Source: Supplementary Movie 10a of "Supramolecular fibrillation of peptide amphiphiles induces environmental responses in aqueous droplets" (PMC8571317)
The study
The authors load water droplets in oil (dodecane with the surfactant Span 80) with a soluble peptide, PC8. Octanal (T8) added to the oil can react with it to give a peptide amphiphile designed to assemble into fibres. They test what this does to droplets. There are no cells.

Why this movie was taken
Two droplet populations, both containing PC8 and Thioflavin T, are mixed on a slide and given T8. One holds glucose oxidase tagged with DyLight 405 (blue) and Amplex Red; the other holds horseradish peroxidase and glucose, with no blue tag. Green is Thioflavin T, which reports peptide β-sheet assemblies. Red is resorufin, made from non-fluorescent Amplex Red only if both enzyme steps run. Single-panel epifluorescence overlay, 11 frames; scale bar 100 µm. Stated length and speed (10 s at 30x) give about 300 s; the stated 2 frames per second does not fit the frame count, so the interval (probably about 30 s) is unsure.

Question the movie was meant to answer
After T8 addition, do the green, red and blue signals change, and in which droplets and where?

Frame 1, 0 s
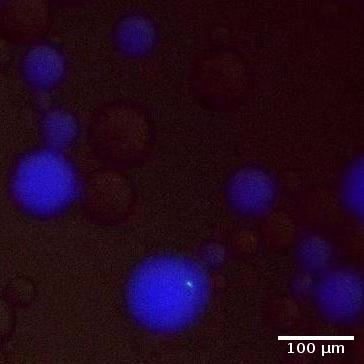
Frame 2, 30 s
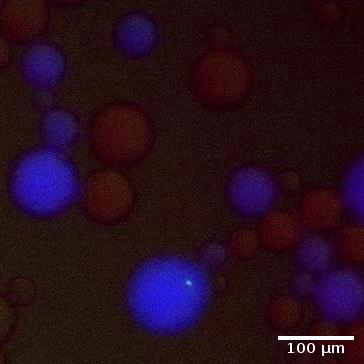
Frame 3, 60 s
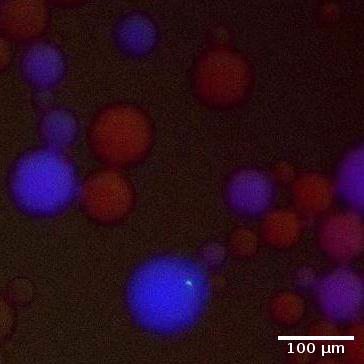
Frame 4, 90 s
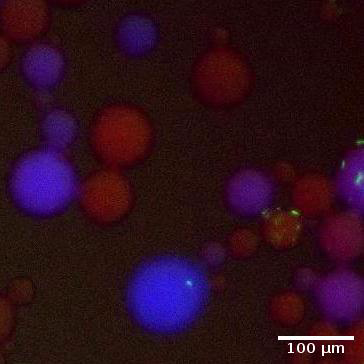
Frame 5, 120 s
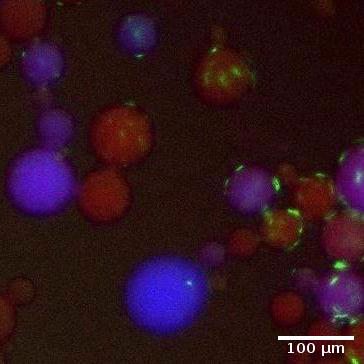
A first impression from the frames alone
Resorufin appears before any visible peptide assembly, first on the peroxidase side. In the frames, untagged droplets gain resorufin at 30-60 s. New Thioflavin T clumps first appear at 90 s, and DyLight 405 stays confined, so small molecules cross before visible fibres exist. Known chemistry requires Amplex Red, glucose and peroxide to redistribute for the full cascade. Inference: T8 itself or early sub-resolution amphiphile may open exchange through the oil, with visible fibres as a later product. Trace peroxide or light-driven Amplex Red oxidation could contribute.

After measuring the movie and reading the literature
Droplets trade molecules before visible fibres appear
After octanal is added, water droplets in oil start sharing small molecules (seen as a red product) about one to several minutes before fibres become visible in them, and the paper itself reports and plots this.

Said first: the cause is untested here. Octanal without reactive peptide, no glucose oxidase and no glucose were not found among the controls. What is seen is an order of signals.

The order is right. In movie 10a, red begins before green in 13 of 13 measured droplets at a low threshold and 12 of 13 at a higher one, the exception being a tie. The top untagged trio droplet goes 41, 62, 87, 99 grey levels over frames 1-4 while nearby oil stays near 38 after frame 1. Green clumps start at frame 4 in one cluster droplet and at frames 5-7 in the others measured. The earlier green step is shared by oil. Blue stays in its own droplets.

Movie 10b repeats it in 10 of 10 droplets: red at frames 2-5, green at 9-14. The second part of the finding is weaker. Untagged droplets start first in 10a (frame 2, against 2-4 for tagged), but in 10b tagged and untagged droplets start together and contact sets the timing. Without T8, droplets gain at most about 4 grey levels, on a different display scale.

The first reader's inference that early sub-resolution amphiphile opens exchange, with visible fibres as a later product, is the authors' own published account. The text says resorufin appears before microfibrillation, assigns this to unresolved nanofibres and adds amphiphile-assisted transport. Supplementary Fig. 12 plots resorufin from 30 s and Thioflavin T from about 210 s, with nanofibres by electron microscopy at 30 s. Fig. 4d gives a nearly flat no-T8 curve and about a third of the signal for a non-fibrillating amphiphile. The reader's other option, T8 itself, is capped by that control but not excluded. Resorufin is known to leak between ordinary surfactant droplets over tens of minutes.

Open point: Thioflavin T should glow on unresolved nanofibres, yet droplet green is flat before the jump. This inference favours soluble or micellar amphiphile as early carrier, but dye sensitivity is unknown.

A side contrast: in dye movies 6b and 7b, rhodamine accumulates at or after visible fibres in 8 of 8 selected droplets, and red at onset looks like green bleed-through; a ninth droplet was disturbed and did not fit. Cargo, direction and readout differ, so this is a lead only.

Verdict: real, repeated, expected, and already reported, plotted and explained in the source paper. Low score.

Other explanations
1. Octanal itself or Span 80 transport without peptide product (about 10% as main cause, likely a contributor). For: resorufin leaks across surfactant emulsions. Against: no-T8 is nearly dark; PC2+T8 gives only about a third. Not excluded, as octanal alone was not tested.
2. Trace peroxide or light-driven Amplex Red oxidation (about 3%). For: faint red at frame 1; slow rise of up to about 4 levels in some no-T8 droplets, although the paper says no red-emitting droplets. Against: rise of tens of levels with T8 (different display scale), low no-T8 bulk curve.
3. Scaling or bleed-through artefact (about 1%). Against: oil flat, droplet-specific, repeated in 10b, and red rises while green is flat.
4. Fibres present but below Thioflavin detection. This is the authors' nanofibre account; part of the main explanation and not excluded.

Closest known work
PMC8571317 (opened): same experiment, same finding, same explanation, with no-T8 and non-fibrillating amphiphile controls. Left over: the per-droplet count in 10a and the untagged-then-tagged order there, which did not repeat in 10b.
PMC6778136 (opened, passages): resorufin moves between surfactant droplets without fibres, almost 50% in 30 min; fluorinated oil, no reaction trigger.
PMC12865034 (abstract only): small molecules transfer between microdroplets.
PMC9241983 (abstract only): intercommunicated cascades with Amplex Red in microcapsules, no fibres.
Nothing substantive is left as new for this finding.

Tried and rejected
Early green rise at frame 2 as hidden assembly: rejected, oil rises equally in 10a and 10b (210 to 215); the small early step in Supplementary Fig. 12b may be this offset (inference).
My first reading that rhodamine enters in the same frame as fibres: withdrawn. At onset, red tracks green pixel by pixel with slope about 0.5-0.6 in 7 of 8 droplets, consistent with green bleed-through; red in the low-green pixels hardly changes at onset (-2 to 3) and rises later in 7b and most of 6b. One further 7b droplet (mid) changed in red before green, at frame 12, and was set aside as disturbed; this counts against a clean order. The 6b right droplet moved after frame 8.
Red saturation in 10b blocks amplitude comparison, not onset. Over-bright single-channel views of 10b were not used.

